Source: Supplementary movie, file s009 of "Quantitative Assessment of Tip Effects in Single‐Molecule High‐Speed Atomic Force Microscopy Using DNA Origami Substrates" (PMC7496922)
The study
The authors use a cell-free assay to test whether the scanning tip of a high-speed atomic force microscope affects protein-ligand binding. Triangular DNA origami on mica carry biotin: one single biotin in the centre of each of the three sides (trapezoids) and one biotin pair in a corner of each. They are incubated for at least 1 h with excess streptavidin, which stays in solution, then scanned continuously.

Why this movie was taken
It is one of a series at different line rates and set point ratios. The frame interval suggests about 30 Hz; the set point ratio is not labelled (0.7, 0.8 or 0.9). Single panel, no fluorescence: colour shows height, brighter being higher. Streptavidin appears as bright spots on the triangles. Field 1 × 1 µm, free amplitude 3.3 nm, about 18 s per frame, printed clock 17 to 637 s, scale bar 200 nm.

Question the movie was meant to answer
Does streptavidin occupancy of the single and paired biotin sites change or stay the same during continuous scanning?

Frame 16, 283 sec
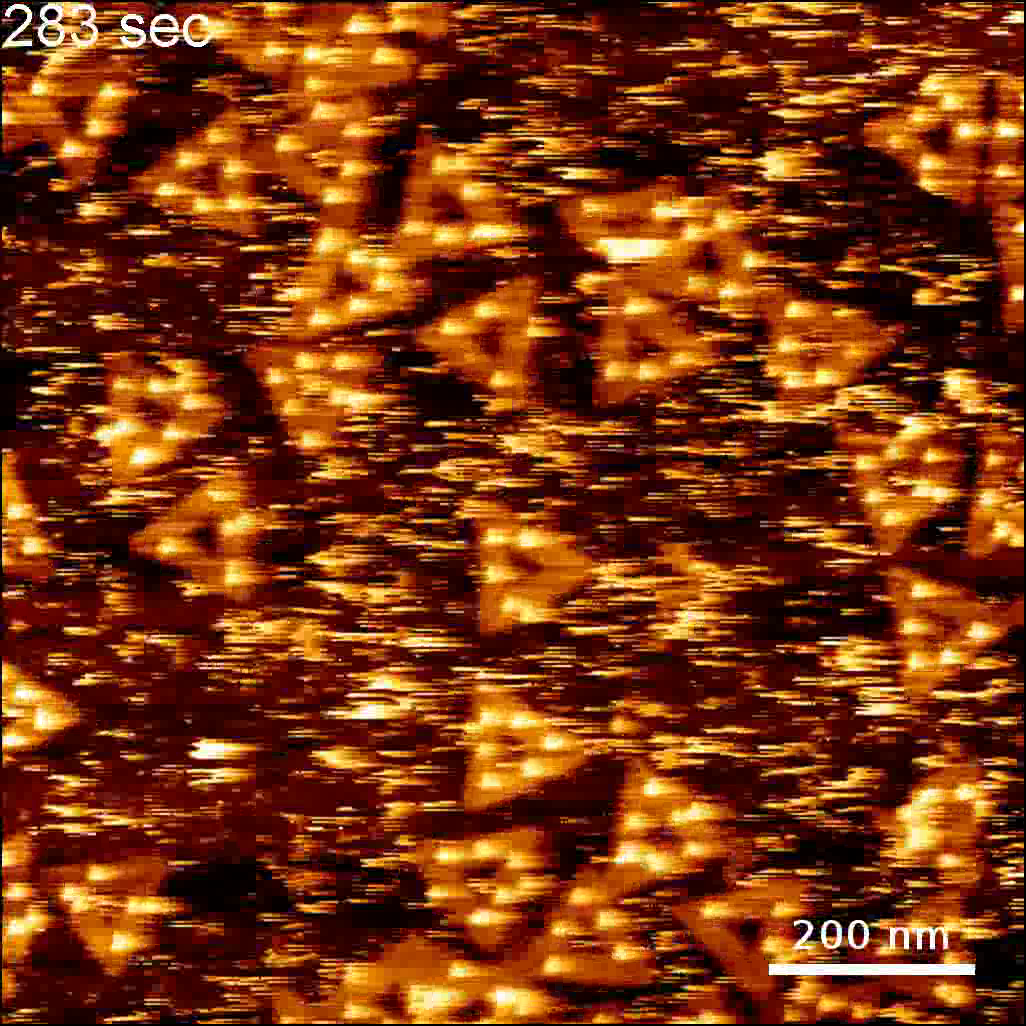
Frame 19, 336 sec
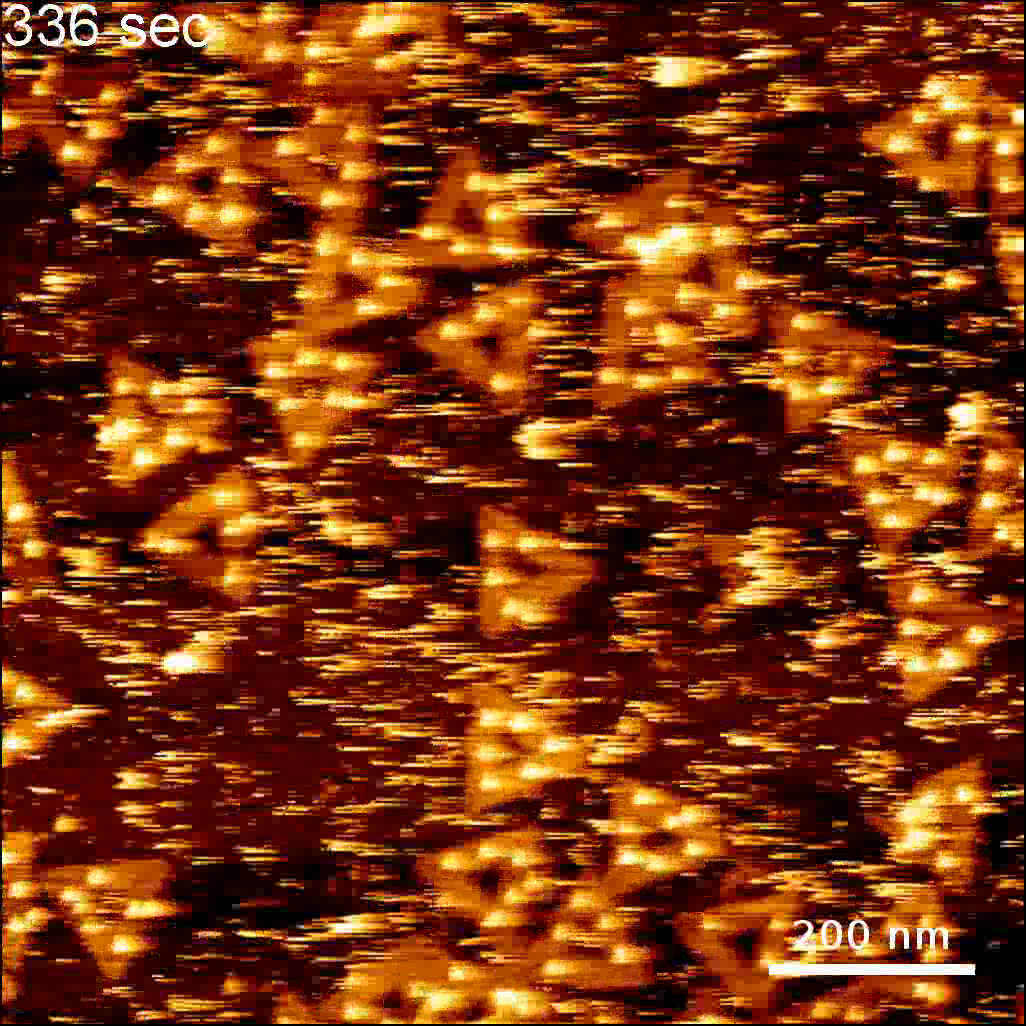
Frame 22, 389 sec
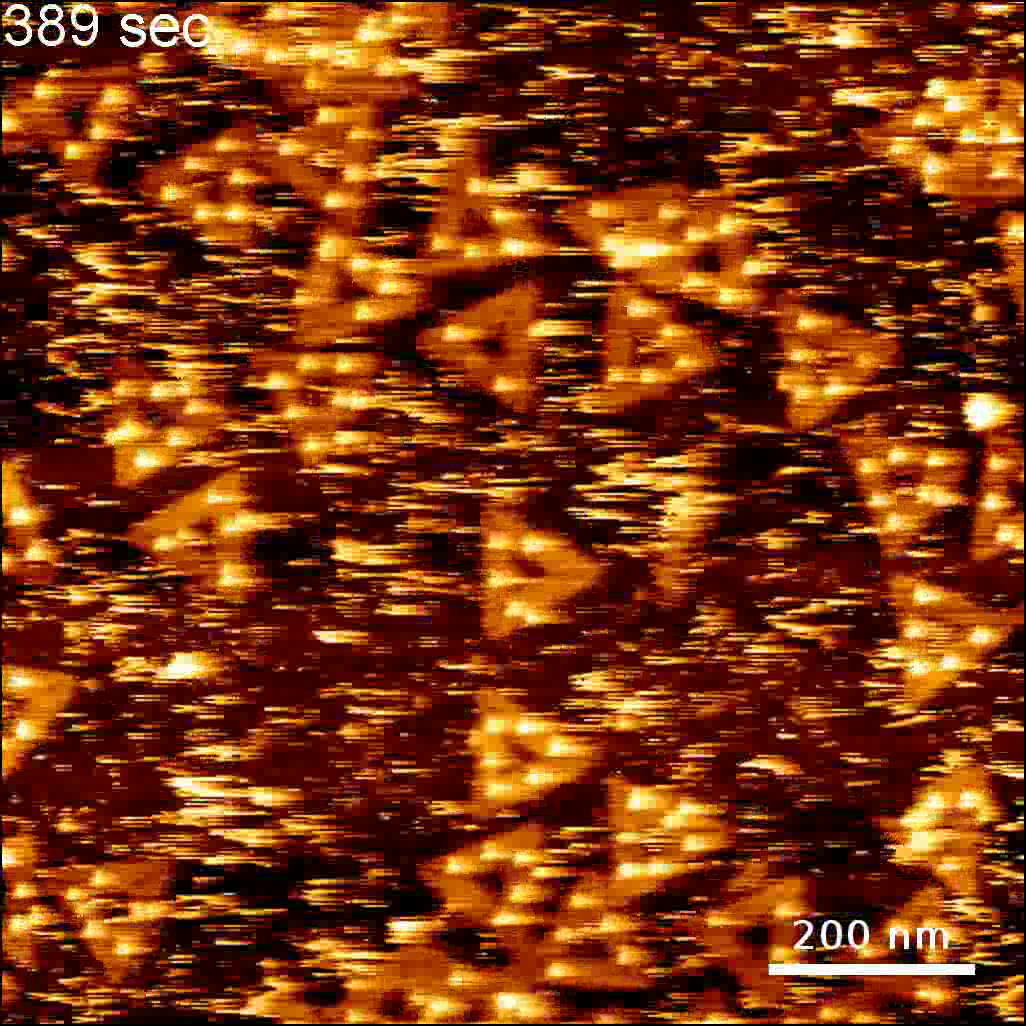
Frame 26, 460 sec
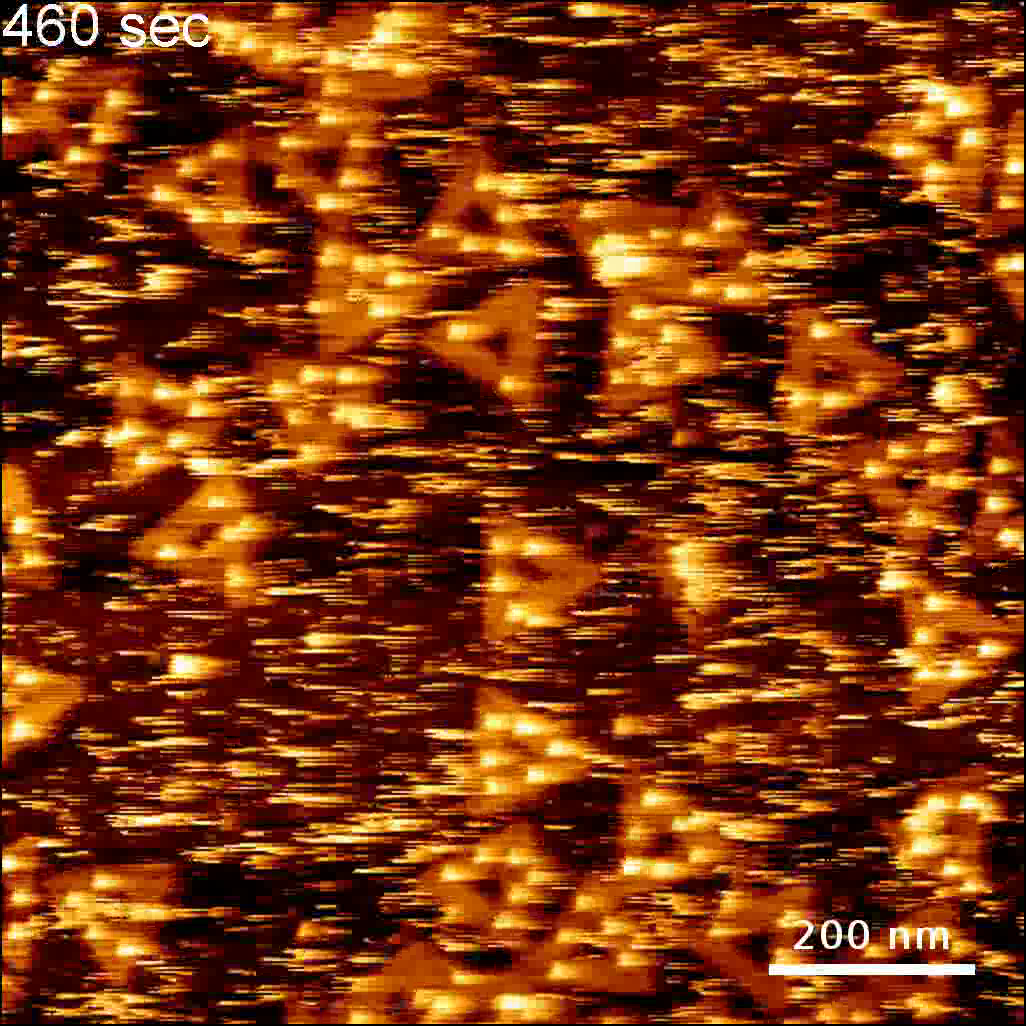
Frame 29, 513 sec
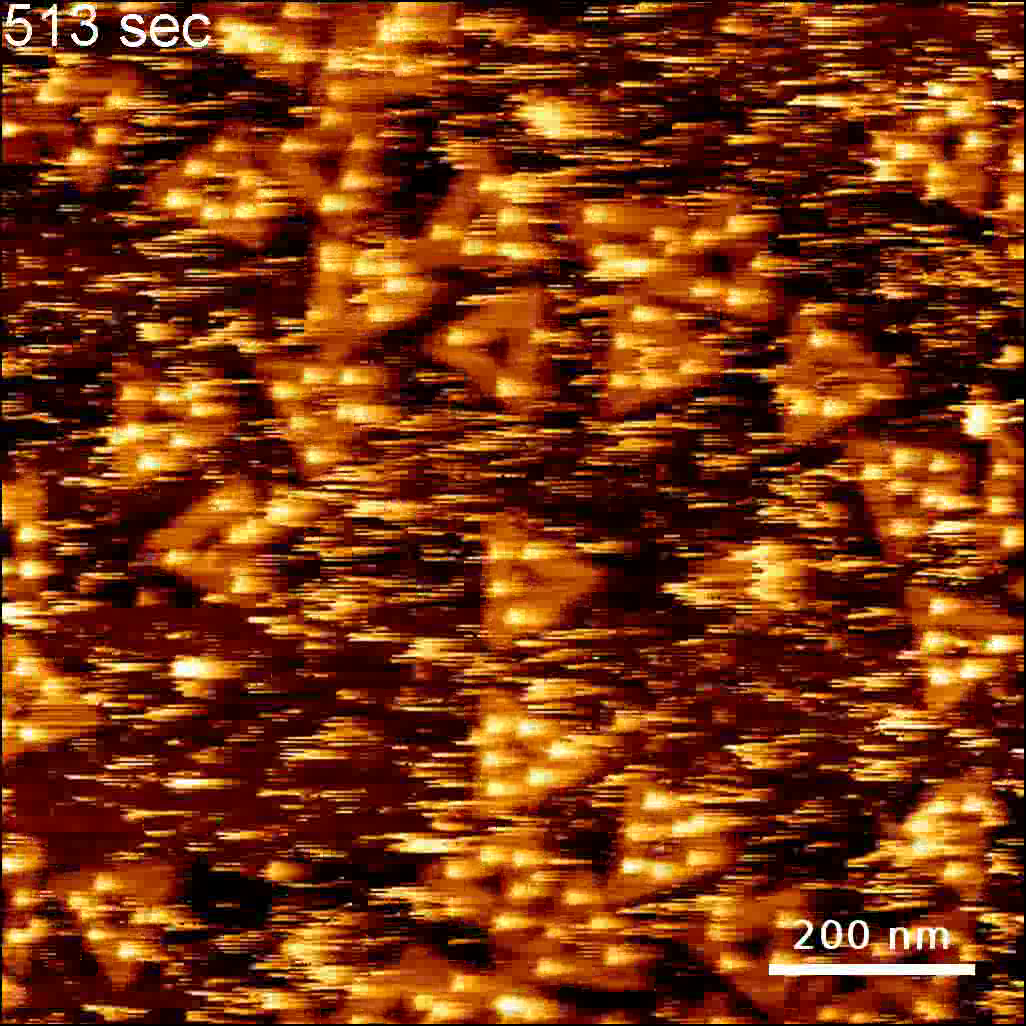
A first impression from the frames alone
Joined origami behave like a pivot that switches between two orientations. Seen: the upper triangle shows an apex at first, a side by about 247–300 s, an apex at 318–354 s, a side by 389–407 s, an apex at 424 s, then mostly a side from 442 s to the end. The tall patch stays at the junction through all of this. Known: streptavidin has four biotin pockets, so it can cross-link. Inference: protein may bridge the two origami as a hinge with preferred angles, rather than the triangle diffusing freely. Threefold symmetry hides the real rotation path, and tip drag could drive it.

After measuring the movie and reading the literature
Drifting DNA triangle carries its own bright patch
A DNA triangle that seemed hinged to its neighbour by protein in fact turns and slides past it, and the bright "hinge" patch moves with that triangle and leaves the neighbour, so the patch is not a fixed joint between the two.

What could not be tested comes first: no movie has the tip withdrawn, the scan direction changed, or monovalent streptavidin, so the cause of the motion is open. This is also one pair in one movie.

The first reader saw two triangles joined at a bright patch, the upper one flipping between two orientations, and proposed a streptavidin hinge. The turning is real; the hinge is not supported.

Rigid triangle fits in 36 frames, repeated with the patch masked, put the upper triangle at 22-45 degrees in frames 1-12, 67-80 by frames 14-17, back to 46-64 at frames 18-20, and 81-98 from frame 25. The return rests mainly on frames 18-19, since frame 20 is a near tie. Four isolated triangles hold their angle with 1-4 degrees scatter; three of eight others turn or wander, though none as far as this one. The motion mainly progresses with time (r = 0.91). A mixture test slightly prefers two groups, but cannot separate switching from drift.

A hinge must stay on both bodies. The patch centre lies inside the upper triangle in 36 of 36 frames, but inside the lower in 6 of 36, all within the first eleven; in all 23 frames from 14 on it is outside the lower one. Its distance from the lower centre rises from 32-44 to 84-103 px. It is best read as a feature of the upper triangle, though it shifts by about 14 px there. Its identity is unknown because the display saturates.

Some measurements pull the other way. The patch starts at or near a real overlap. Position and angle are coupled: a pivot shared with the lower triangle leaves 12 px error, below all shuffles, though the gain is marginal within time blocks (p = 0.04-0.06). A pivot fixed on the mica fits better (9 px, p = 0.003-0.013), which argues against linkage to the neighbour, but that point falls outside the upper triangle. Rolling contact or correlated fit errors remain possible.

Elsewhere, two s013 triangles without a tall patch turn, and a patch sits on a single triangle; they were chosen by eye. Bright-patched triangles turn in s010 and s016, by eye.

The simplest account is a loosely held triangle moving past neighbours, possibly nudged by the tip. The source paper measures occupancy only, but its Figure 1d appears to show a tracked triangle turning, without comment. Mobility and easy manipulation of poorly held origami are already stated by the same group (PMC8399889). Interest is low.

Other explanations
1. Short fixed streptavidin hinge at the patch: about 0.04. Against: 23 of 23 frames from 14 on have the patch outside L. For: U's pose relative to L is coupled to angle. A common U-L pivot leaves 12.0 px rms (patch-blind), better than all 1000 full shuffles (median 22.8), but within time blocks the gain nearly disappears (shuffle median 13.0, p = 0.04; 0.063 with the full fits), and the pivot lies about 107 px from L's centre, outside L.
2. Swing about a point fixed on the mica, not on L: about 0.1. This fits better than the L pivot: 9.1 px (shuffle median 29.9), within-block p = 0.003 (0.013 with the full fits). But the point lies about 67 px from U's centre, outside U's edge, so it is not a pinned corner; rolling or correlated fit errors may give it.
3. Hidden or sliding tether: about 0.08, untested.
4. Imaging artefact: about 0.03. Field drift is about 15 px down and 5 px left; four controls hold their angle.
5. Patch is only stacked DNA where U overlaps L: under 0.1 for the whole movie; the overlap almost vanishes while the patch persists.

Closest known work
Nearest: PMC8399889 (opened by keyword passages), same group: too little Mg2+ gives high mobility of adsorbed origami, susceptible to post-adsorption manipulation. Same: weakly held triangles on mica move. Differs: no streptavidin pair followed; Mg here is 10 mM. Left as new: only the frame-by-frame measurement of this pair.
PMC7496922 itself (opened): Figure 1d appears to show a single triangle turning.
PMC11475364 (opened by keywords): streptavidin dynamics on origami; passages returned held nothing on bridging or rotation.
PMC12257290 (opened by keywords): no match for cross-link, bridge, dimer, stack or aggregate.
PMC12058615, PMC9268156 (abstracts only): origami lattice assembly on mica, diffusion on lipid bilayers. Three searches found no streptavidin hinge between triangles; that is not proof of absence.

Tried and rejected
Frames 6, 9, 15 and 19 had competing minima (frame 6: 1291 chosen over 1265; 9: 975 over 962; 15: 1215 over 1212; 19: 1128 over 1112), chosen for continuity; frame 13 was ambiguous and dropped from spread and pivot tests. Frame 20 was kept at its lower cost (44 over 77). Two control tracks began at wrong coordinates and walked to neighbours; redone in a check. s013 patch-triangle angles are unreliable after frame 11 and not used. Two-component mixture rejected as evidence of switching because of the trend. First-draft claim that all three movies showed turning without a patch was too wide: only s013 does. Checks returned nothing.

